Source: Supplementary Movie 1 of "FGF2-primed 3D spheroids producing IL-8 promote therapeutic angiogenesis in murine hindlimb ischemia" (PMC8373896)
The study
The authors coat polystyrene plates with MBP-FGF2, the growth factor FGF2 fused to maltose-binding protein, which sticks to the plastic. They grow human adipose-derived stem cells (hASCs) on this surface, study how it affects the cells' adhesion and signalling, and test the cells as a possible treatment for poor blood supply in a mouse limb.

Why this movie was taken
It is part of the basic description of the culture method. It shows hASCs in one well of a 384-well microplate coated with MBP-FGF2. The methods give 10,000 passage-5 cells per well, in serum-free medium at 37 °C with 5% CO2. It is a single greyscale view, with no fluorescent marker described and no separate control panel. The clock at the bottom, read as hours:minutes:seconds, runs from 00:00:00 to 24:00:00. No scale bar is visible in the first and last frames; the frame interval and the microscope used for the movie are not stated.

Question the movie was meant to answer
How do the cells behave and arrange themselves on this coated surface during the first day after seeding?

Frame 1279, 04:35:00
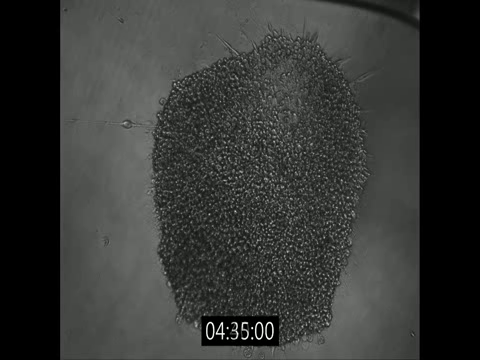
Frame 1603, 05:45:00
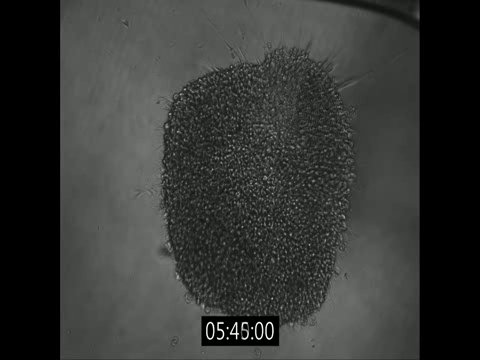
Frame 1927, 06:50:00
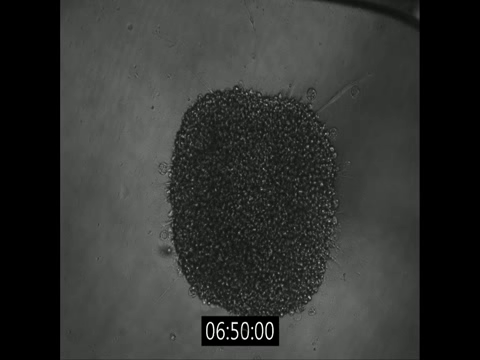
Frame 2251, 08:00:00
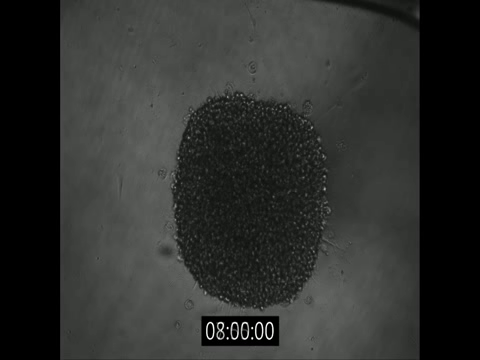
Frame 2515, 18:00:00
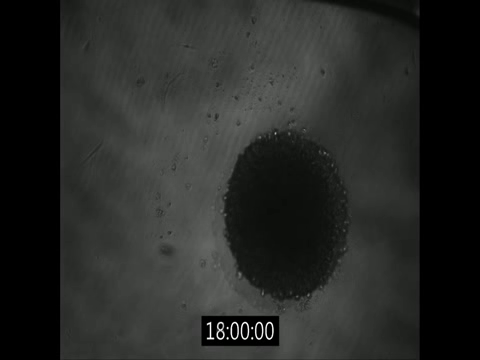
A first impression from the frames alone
The mass shrinks about fourfold in footprint but keeps nearly the same elongation. Seen: rough contact-sheet readings give a length-to-width ratio of about 1.35 at 03:45, 1.45 at 04:35–05:45, 1.35–1.4 from 06:50 to 18:00 and 1.3 at 24:00, while footprint falls about fourfold. Corners and lobes smooth early, but the long axis does not relax. Established: a fluid-like cell aggregate governed by surface tension tends to round up over hours. Inference: the body may contract as a solid-like, jammed or matrix-bound material that smooths local corners but retains the shape of the original sheet or well. This qualifies the notes' surface-tension reading. Slow relaxation, a tilted body or hidden anchors at the ends are alternatives.

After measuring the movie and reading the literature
Persistent oval shape is a squeezed picture
In this one movie the stem-cell mass looks oval for 20 hours mainly because the picture was narrowed to about 75-80% of its true width; once that is undone, the mass still shrinks about fourfold in area but is close to round from about six hours on.

What could not be tested comes first: there is one well, one movie, no original file and no scale bar. The squeeze described here is measured from the pixels; its origin is inferred.

Human fat-derived stem cells settle on a coated well, form a sheet, peel off and contract into one ball within a day. The first reader saw that the body shrank about fourfold yet stayed oval, and proposed that it contracts like a solid that remembers its shape.

As displayed, that is right. The outline falls from 67,135 to 17,095 pixels, 3.9-fold, while length over width stays between 1.32 and 1.51 and ends at 1.34. But the long axis stays along the image vertical and the picture fills an exact square, so I asked whether the picture is stretched.

Single cells answer this before any tissue exists. In one early frame 140 of 174 rounded cells are taller than wide and 10 are wider; in another, 135 of 180 and 12. Their mean ratio, about 1.2, is what round synthetic cells give when narrowed to 0.75-0.80 of their width; unsqueezed ones give 0.99-1.00. All four image quadrants agree, and transposing inverts the ratio.

Some measurements did not support this. Cell-to-cell spacing showed no squeeze in early cells and the opposite in packed ones. After a full 4:3 correction the cells look slightly too wide, so the true factor may be nearer 0.80.

Over that range, the sheet starts at 1.14-1.20, drops to 1.04-1.09 at 06:05 just after its upper lobe detaches, rises slightly to 1.07-1.13 at 18:00 and ends at 1.01-1.07. The rounding is thus mainly one step, not the steady relaxation that would fully refute the reader. A slight residual oval remains possible. The fold loss in area is unaffected by a uniform squeeze.

The paper's own data fit: 33 of 33 spheroids lie below eccentricity 0.5, a ratio under 1.155, while the displayed 1.34 would lie outside all of them. Supplementary Fig. 1A reprints these stills with the same oval and no scale bar. One panel of Fig. 2C may itself be stretched, so I do not lean on it.

The nearest biology I opened is rod-shaped microtissues that shorten more than they narrow; spheroid fusion can also depart from the liquid-drop model. Whether this body is fluid or solid is untested. The persistent oval is mostly a display artefact (93%); what remains is compaction and rounding that the paper already describes.

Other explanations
1. Solid-like or matrix-bound contraction keeping the sheet's shape (the reader's reading). For: displayed ratio 1.32-1.51; with a 0.80 correction a small oval (1.07-1.13) remains after 06:05. Against: cells stretched before any tissue forms (140 of 174); 33 of 33 published spheroids rounder than the displayed one. Not excluded for the small residual. As main cause of the oval: 0.03.
2. Real relaxation on top of the squeeze. For: corrected ratio falls from 1.14-1.20 to 1.04-1.09 by 06:05 and 1.01-1.07 at 24:00. Against a smooth surface-tension course: it is a step, then nearly flat. Tension, contractility and loss of anchors cannot be separated in one well.
3. Tilted body or hidden anchors. For: the upper lobe and its threads hold until about 05:50 and the ratio steps down when they go. Could explain the early elongation and the 18:00 bump; does not stretch single cells. As main cause of the late oval: 0.02.
4. Cells truly elongated vertically, or lighting that mimics it. For: strong side lighting in simulation gave up to 1.13, but with only 16 detections. Against: normal shading gave 0.99-1.01, and this leaves the mismatch with the paper's roundness data. 0.02.

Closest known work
PMC8373896 (opened; source): same method; final spheroids near-round (33 of 33 below eccentricity 0.5), which contradicts a retained oval. What is left as new: only that this video and Supplementary Fig. 1A are squeezed, a display point, not biology.
PMC6308197 (opened): nearest biology. Rod microtissues of gingival and periodontal cells contract over 24 h, length to about 32% and 50%, width to about 73% and 62% of the original, so elongation falls. Different cells, and a mould.
PMC7387529 (opened): fusion of mesenchymal and epithelial spheroids departs from the liquid-drop model; about fusion, not a contracting sheet.
PMC12616473 (opened, passages): same group and method, 'spherical microtissue'; no shape time course in the passages read.
PMC13223357 (opened, passages): same coating, other stem cells; nothing on outline shape in the passages read.
PMC7081039 and PMC6815607 (abstracts only): stem cells spontaneously form spheroids in dishes.

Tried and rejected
- First outline segmentations: darkness thresholds leaked into the dark right side, and the clock box inflated a check ratios from 05:45 to 09:40; a check times after 08:00 were wrongly interpolated. Checks use the printed clock.
- Pair spacing and autocorrelation as anisotropy tests: did not support the squeeze (pair spacing equal, or opposite in packed cells). Peak picking is crude there, but it counts as non-support.
- An exact 4:3 factor: narrowed to 0.75-0.80 after size-matched calibration.
- Narrow clock digits (text width/height 3.78): font unknown, not used.
- Crossfaded frames (about 16:00) avoided.
- A check gave no output; rerun as a check.

